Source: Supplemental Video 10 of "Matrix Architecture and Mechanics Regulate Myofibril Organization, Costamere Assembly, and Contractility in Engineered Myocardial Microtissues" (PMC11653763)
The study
The authors seed human iPSC-derived cardiomyocytes on synthetic dextran vinyl sulfone fibre matrices suspended between two flexible PDMS posts, vary fibre alignment, fibre stiffness and post stiffness, and study tissue structure and contraction. Tissue-specific finite element models are built from images of fibres and myofibrils and from recorded post motion.

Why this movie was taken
It sets measurement beside model for one spontaneously contracting tissue. Both panels are overlays on a greyscale image of the tissue between its left and right posts. Top: coloured dots give measured tissue displacement, used to check the model (scale -8 to 8 µm, blue to red, grey near zero). Bottom: a continuous simulated map, labelled displacement (same scale) in the first frame and sarcomere strain (-15 to 15%, pale at zero) in the last; when it switches is not stated. The sign convention, fibre and post stiffness of this tissue, frame interval and playback speed are not given. No clock or spatial scale bar.

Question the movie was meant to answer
How do measured and simulated displacements compare across the tissue over time, and how is simulated sarcomere strain distributed?

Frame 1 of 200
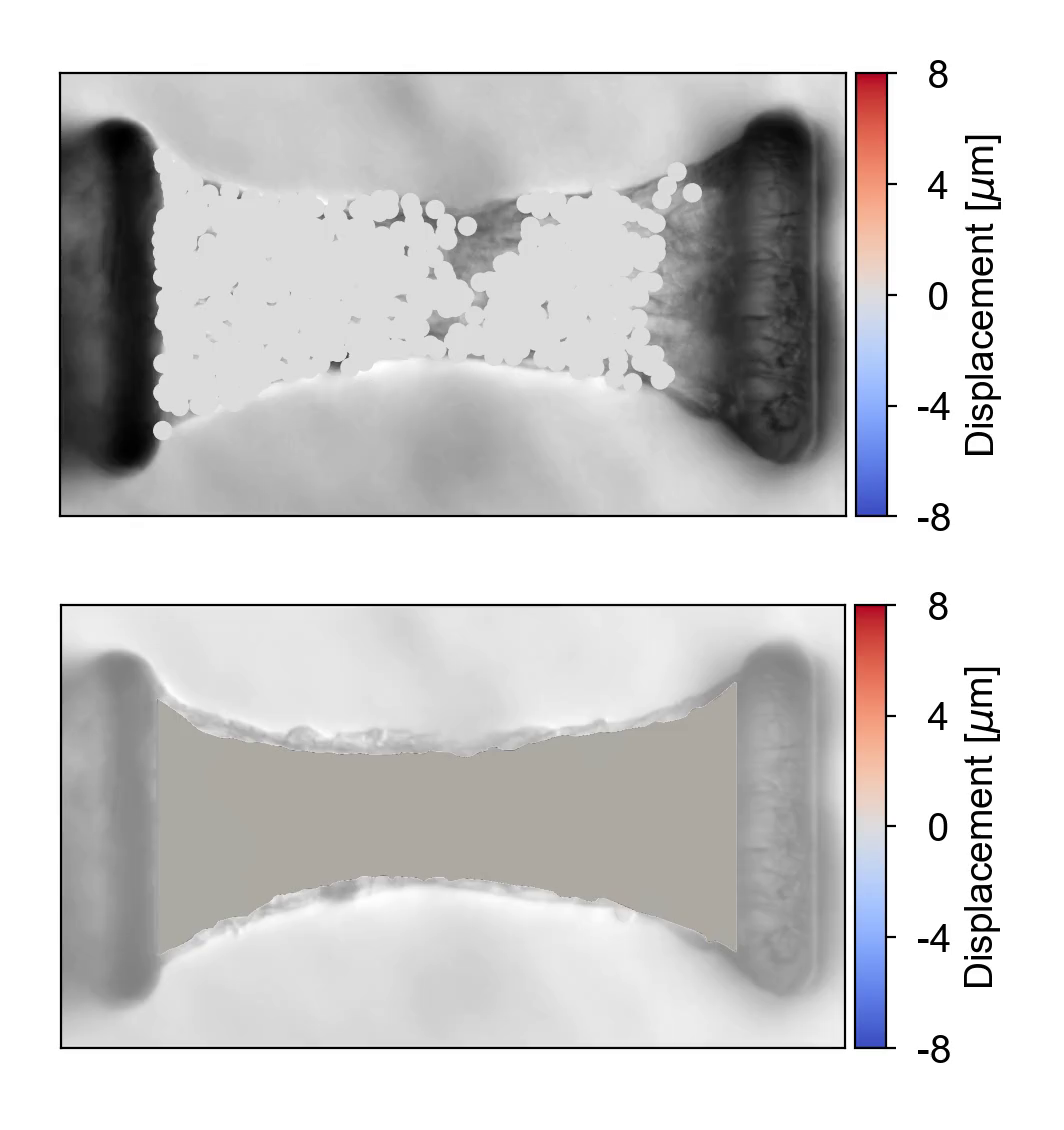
The system is a sheet of human iPSC-derived cardiomyocytes grown on a synthetic fibre matrix and anchored to a flexible post at each end. In cardiomyocytes generally, each spontaneous action potential lets in calcium, which triggers further release from the sarcoplasmic reticulum. Calcium binding to troponin then lets myosin pull on actin, so sarcomeres shorten along their myofibrils. Here that force must deform the fibres and bend the posts, whose elastic recoil helps restore length as calcium is cleared. Because the cells are mechanically coupled, a strongly contracting region can stretch a weaker neighbour; local displacement therefore reflects the whole tissue and is not a direct readout of local shortening. The experiment tests whether a model built from this tissue's own fibres and myofibrils reproduces its measured motion, and then uses it to estimate sarcomere strain.

The tissue is now at its reference state, probably relaxed between beats: tracked points and simulated map both sit near zero throughout. This agreement is likely set by definition, so it does not yet test the model. The tissue narrows at mid-span and flares toward both posts, consistent with inward pull on its free edges under resting tension. Tracking is missing beside the right post and in a mid-tissue patch, so measurement cannot check the model there.

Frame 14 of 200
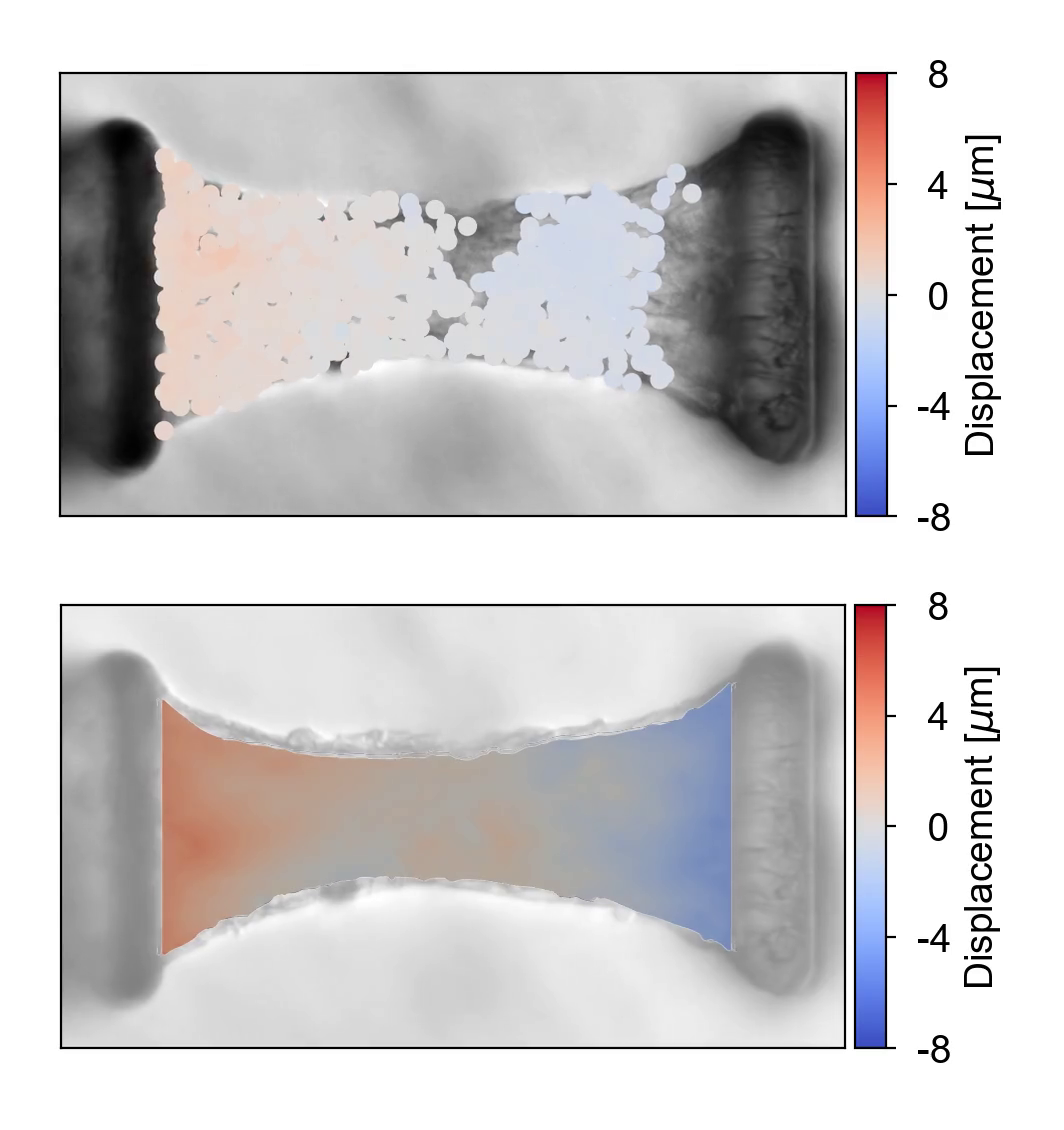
The cardiomyocytes have begun a contraction and are pulling both posts inward. The model's edges shift toward mid-span where displacement is positive on the left and negative on the right, so positive here means rightward motion. After a quiet start, both ends engage together with no visible travelling wave, consistent with rapid electrical spread through coupled cells, though the sampling cannot exclude a fast one. Near-zero displacement at mid-span does not mean idle cells: opposing pulls balance there, and shortening shows as the gradient from end to end.

Model and measurement agree on this pattern but not yet on timing or size. The simulated tissue moves clearly by frame 10, the tracked points only faintly by frame 12, and near the left post the simulated motion is now about threefold larger. The imaged posts start moving together in both panels, near frames 11-12, so the recordings are aligned and the lead belongs to the simulation itself: its ends pull away before the post beside them moves. A shift in when the model is activated could explain much of the size gap during a steep rise. The model also predicts a rightward-moving patch beyond mid-span, implying local stretch on its left side, probably from uneven myofibrils; the tracked points show no clear counterpart.

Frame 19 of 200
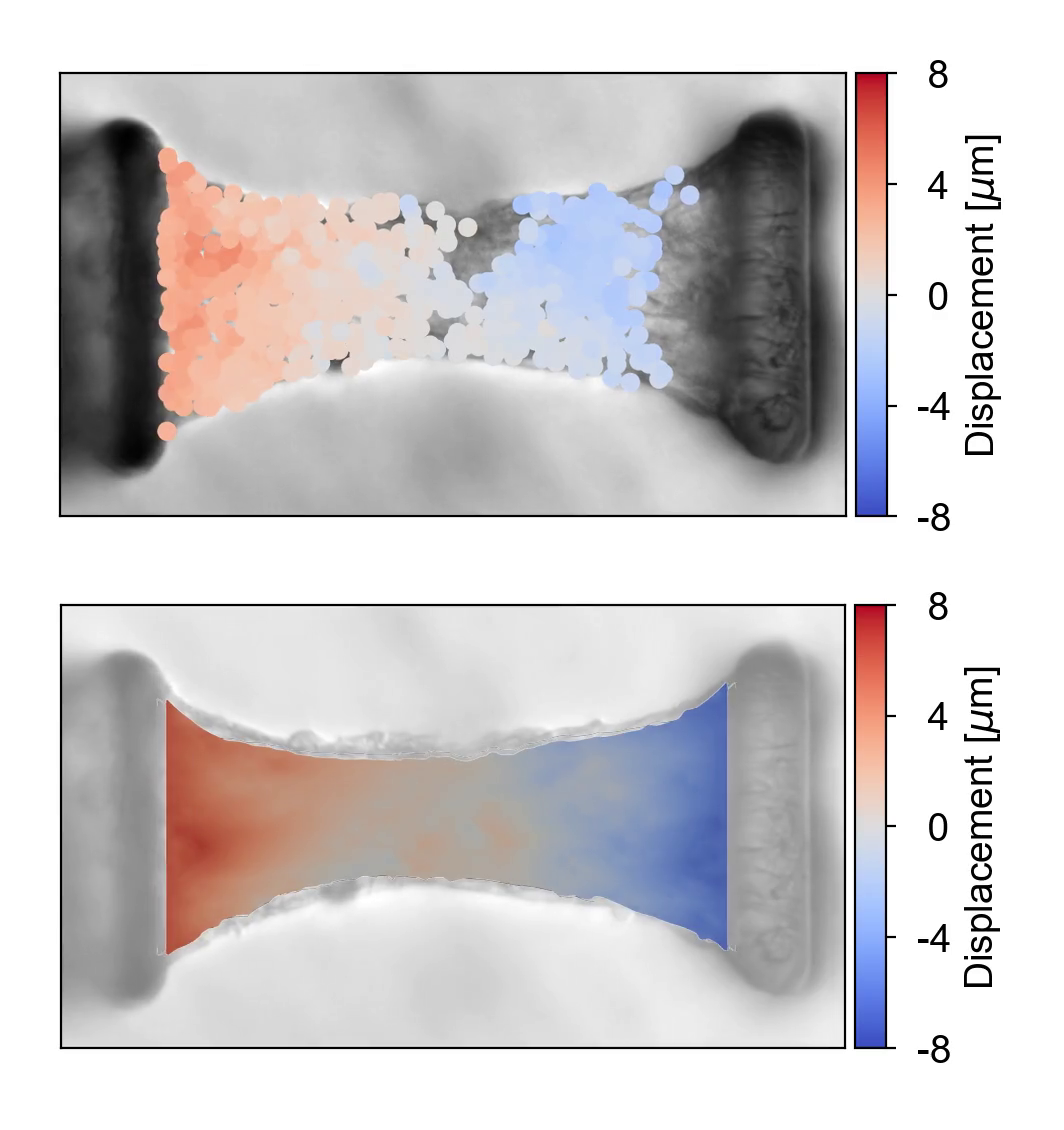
The cardiomyocytes are still shortening, and cross-bridges are probably still being recruited while calcium stays high. Both ends draw further inward without a pause, so active force is still outgrowing the rising resistance of posts and fibres. Measured motion near the left post climbs from about 1 to 3-4 µm while the model goes from roughly 3-3.5 to 5.5-6 µm. The gap stays similar as the ratio falls to about twofold, which favours a timing offset of the simulated beat, though a real amplitude error remains possible.

The tissue does not shorten evenly. Measured displacement peaks just inside the left post, in the upper half, and exceeds that at the post edge. The strip between is therefore probably being stretched by stronger neighbours. The model also places a peak there, but lower. On the right, measured motion is strongest in the upper tracked tissue, at about 2 µm, whereas the model peaks at the post, where tracking is missing. The imaged right post itself is drawn in by more than the tracked tissue, so the untracked strip is shortening too. The model's rightward-moving patch beyond mid-span persists with little growth, still without a measured counterpart.

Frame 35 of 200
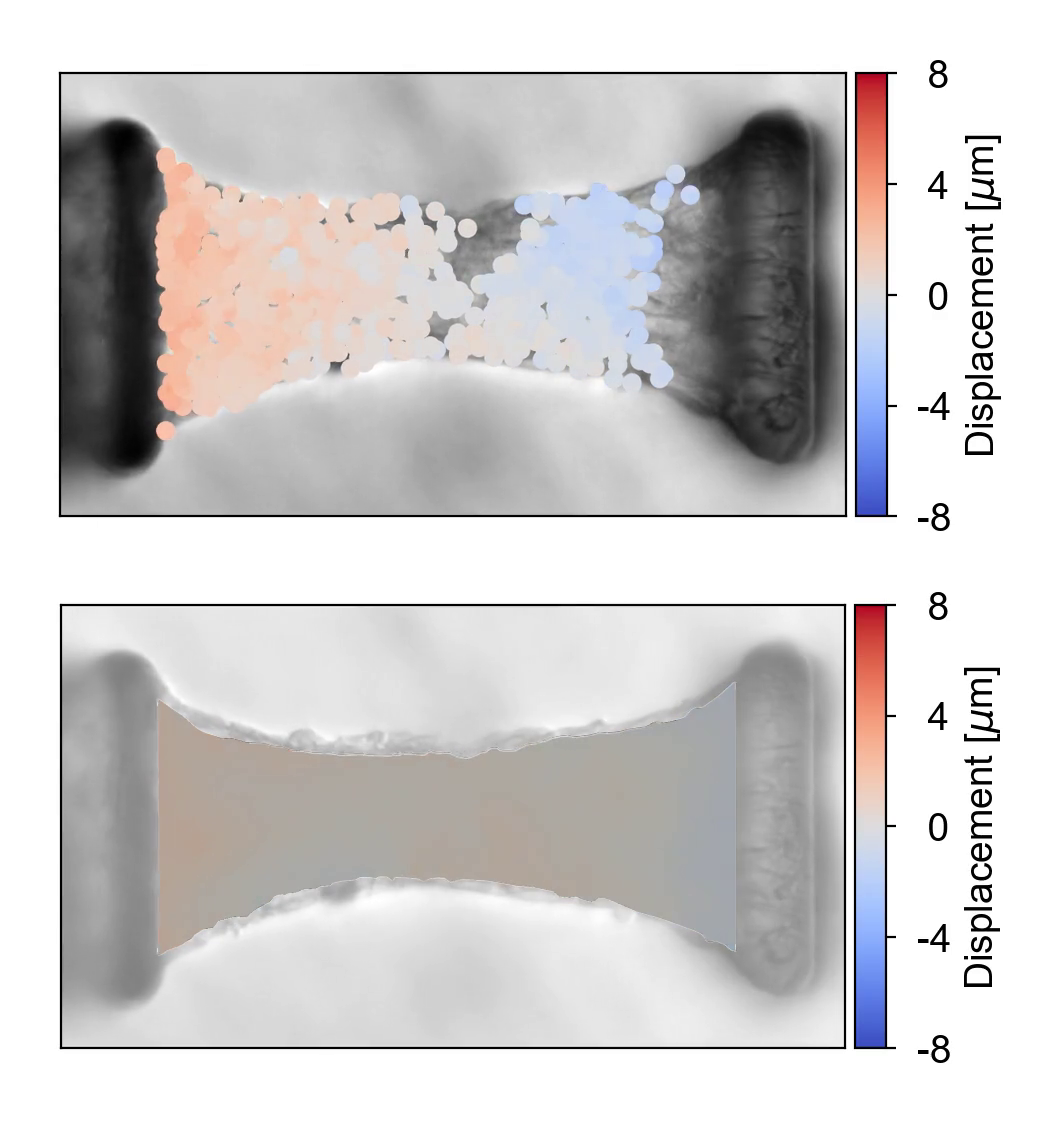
The cardiomyocytes have passed peak contraction and are relaxing. Calcium is probably being pumped back into the sarcoplasmic reticulum and extruded, so cross-bridges detach while bent posts and strained fibres pull the tissue back out. Measured displacement near the left post peaks at about 5-5.5 µm around frames 27-30, then falls to about 2 µm, mostly in the last few frames. Both ends recoil together, so relaxation, like activation, looks near-synchronous.

The model peaks earlier, around frames 23-26, and is below 1 µm while the real tissue is still partly shortened. It leads by roughly 3-4 frames on rise, peak and fall, a nearly constant shift that strengthens the timing-offset reading. A smaller amplitude gap remains at the left: the simulated tissue peaks at about 6.5 µm at the post edge and 7 µm just inside it. In the image, the inner face of each post moves about 5 µm but its far side about 7 µm, probably because the posts tilt, so part of the gap may depend on which level of the post the model follows.

The model's rightward-moving patch fades with the beat, and the measured peak just inside the left post flattens. Both fit uneven active shortening rather than permanent deformation.

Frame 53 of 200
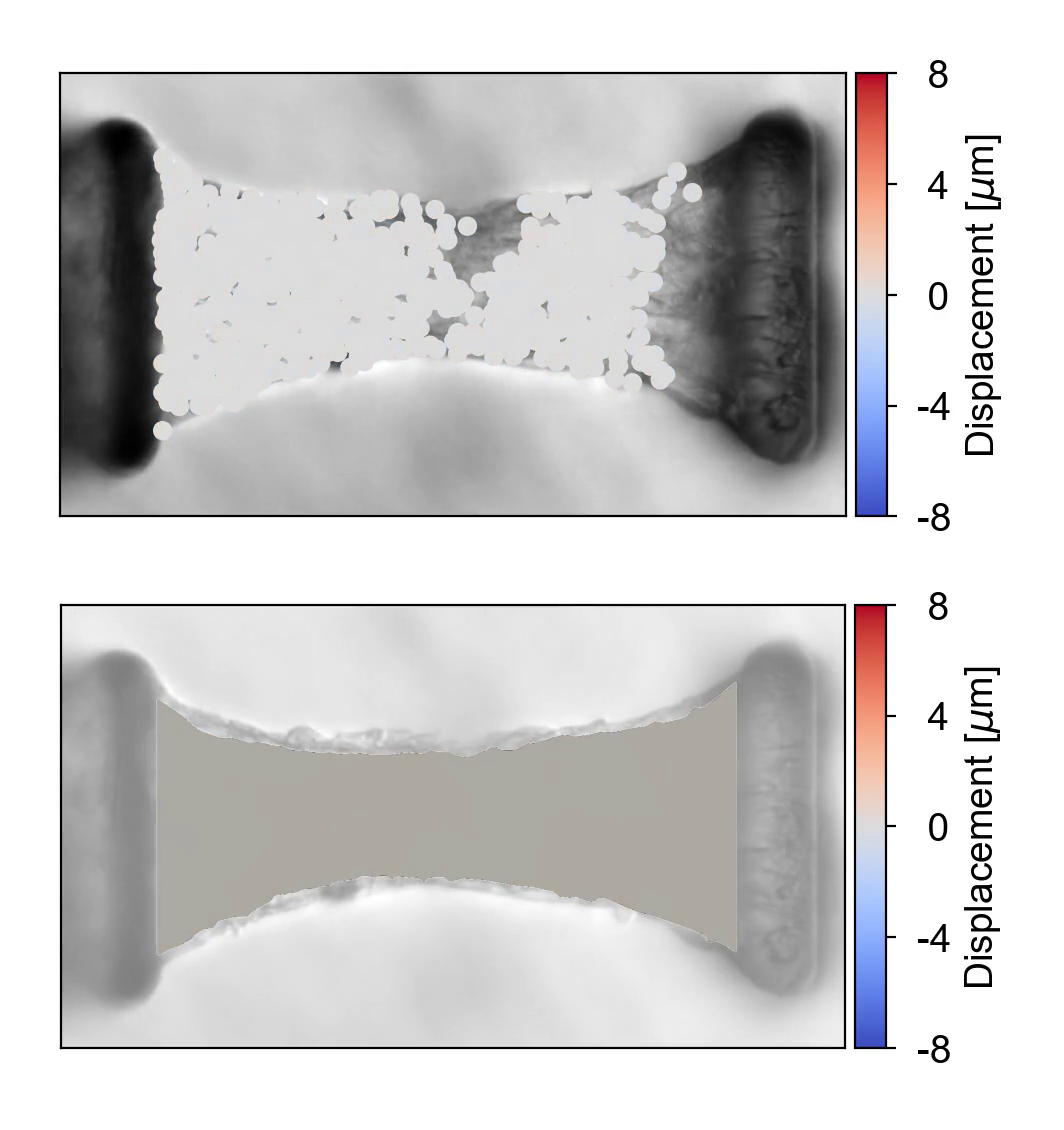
The cardiomyocytes have finished relaxing and the tissue is back at its resting length. Measured motion near the left post falls from about 2 µm to 1 µm by frame 38 and to almost nothing by frames 41-44. The slowing tail is expected, since the restoring force fades as the posts straighten and the last cross-bridges probably detach as calcium falls. Both ends recover fully, so fibres and posts behaved essentially elastically over this beat. The model reaches zero by frame 38, again several frames early.

Small residuals of both signs remain at scattered points through frame 50. Neighbours disagree and the pattern barely changes, so this is more likely accumulated tracking error than active cells, and it cautions against reading sub-micrometre local differences as biology. By frame 53 the residuals have vanished together, which relaxation would not do. The tracking was probably re-zeroed for a new beat, or the same beat is being replayed; if replayed, later cycles would not be independent tests of the model.

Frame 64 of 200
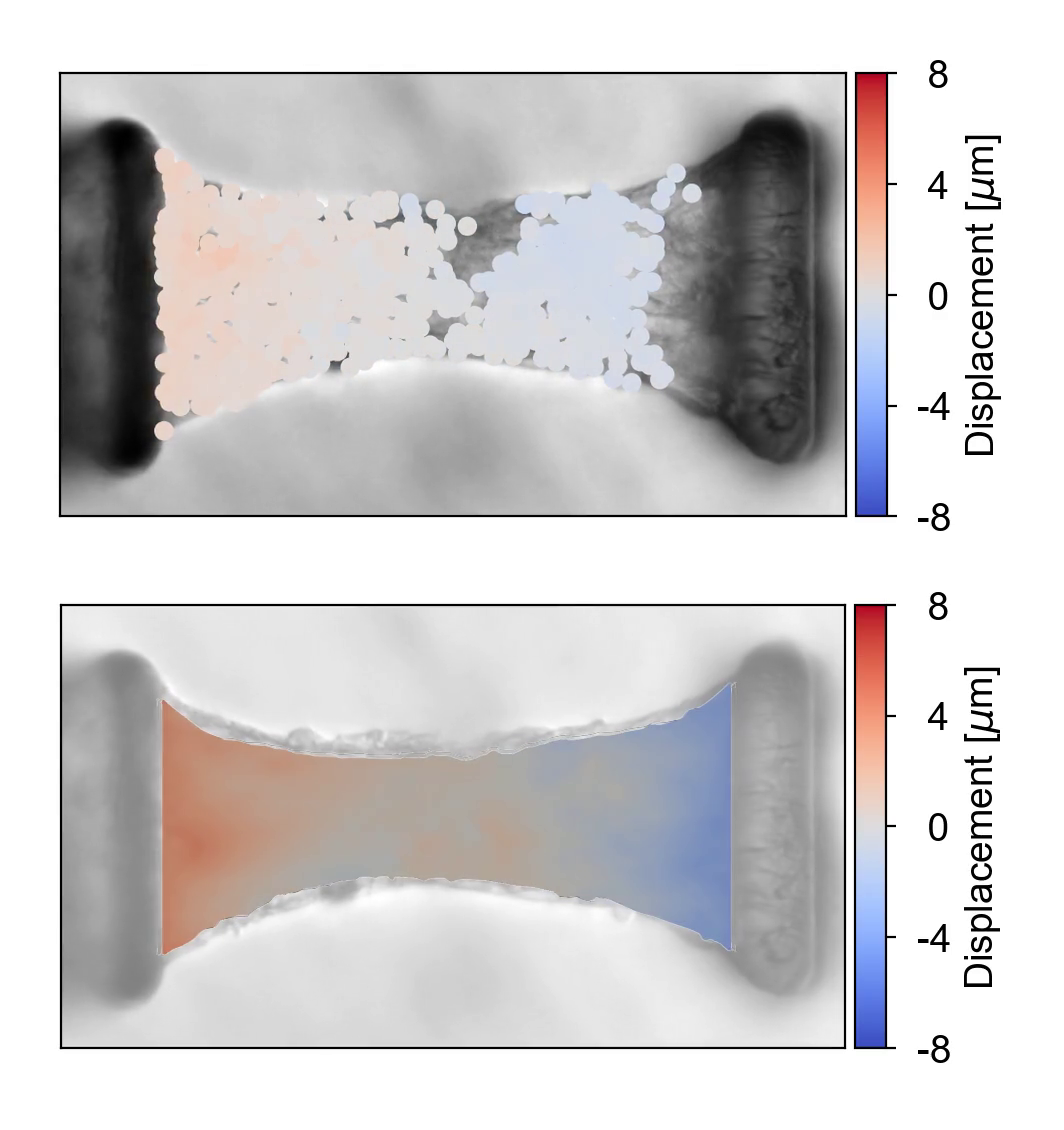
The cardiomyocytes are shown shortening again after a quiet pause, and both ends draw inward with no wave visible between them. Measured tissue stays still through frame 60, stirs faintly at 62 and by 64 reaches about 1 µm at the left and about 0.5 µm the other way at the right. The model moves first, faintly at frame 59, keeping its lead of roughly three frames.

Unevenness appears early in the rise: the measured peak just inside the left post's upper half and the model's lower peak and rightward patch beyond mid-span all return in place. They strengthen where they stand, which suggests fixed differences in myofibrils, fibres or coupling rather than a travelling activation.

Both panels match the first beat's onset exactly 50 frames earlier, point by point. Regular pacemaking could do this, but with the simultaneous re-zeroing, replay of one beat is more likely. The match then says little about beat-to-beat reproducibility.

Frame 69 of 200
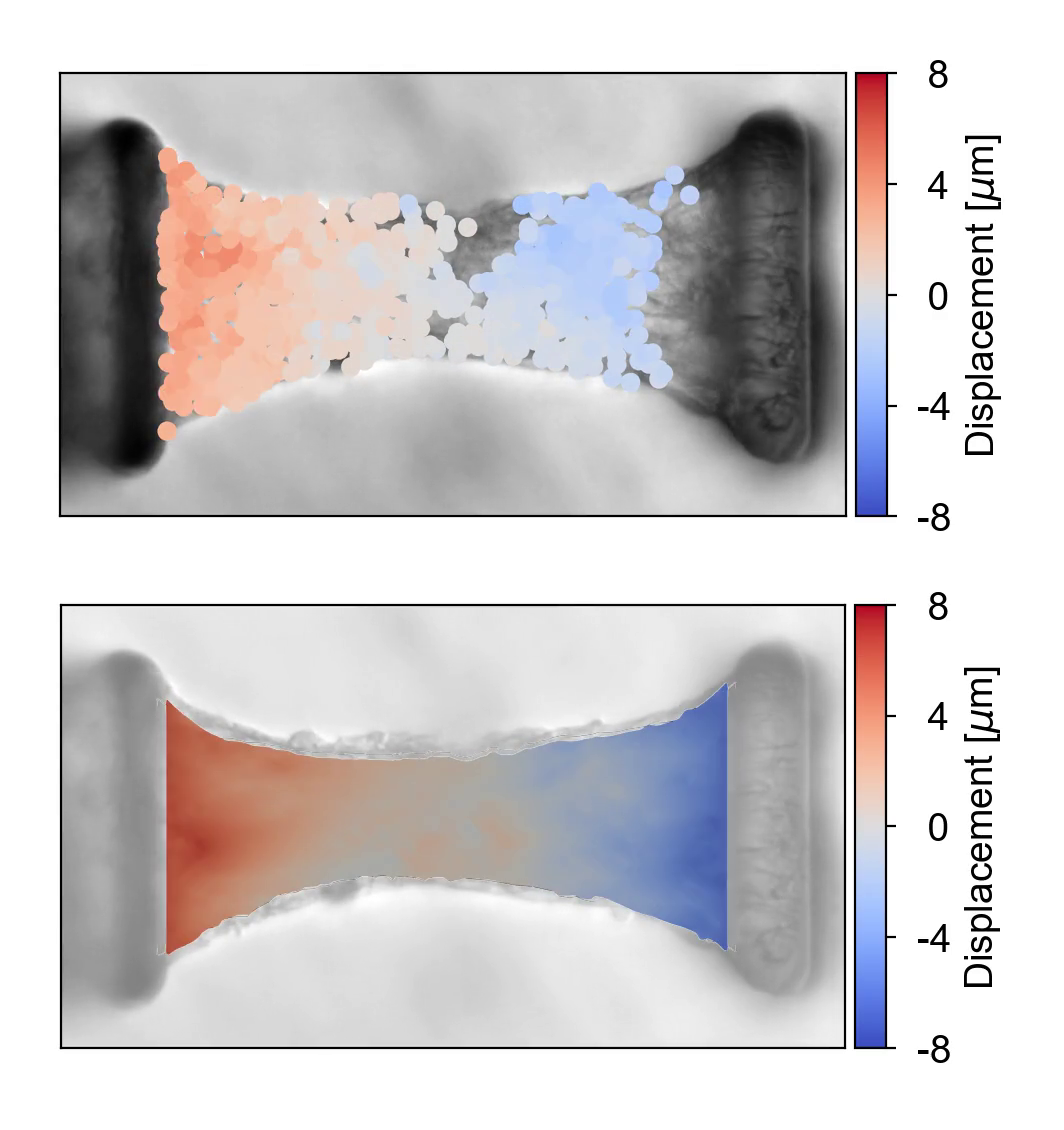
The cardiomyocytes are still building force, and both ends keep drawing inward without pause. Measured tissue beside the left post goes from about 1 to 3-3.5 µm, with the fixed peak just inside it near 4 µm, while upper tissue on the right reaches about 2 µm the other way. The model, again ahead, approaches 6 µm at both posts. This closely repeats frame 19, so replay remains likely.

Net shortening is concentrated toward the ends. In both panels displacement falls inward from each end, then stays near zero across much of the middle. This refines the frame 14 note: a flat stretch means little net length change, though its cells may still generate tension, nearly isometrically, against stronger neighbours.

A small measured cluster left of the tracking gap turns slightly leftward amid rightward-moving tissue. It strengthens in place from about frame 66, suggesting locally uneven shortening, but it is sub-micrometre, absent from the model and could be tracking error.

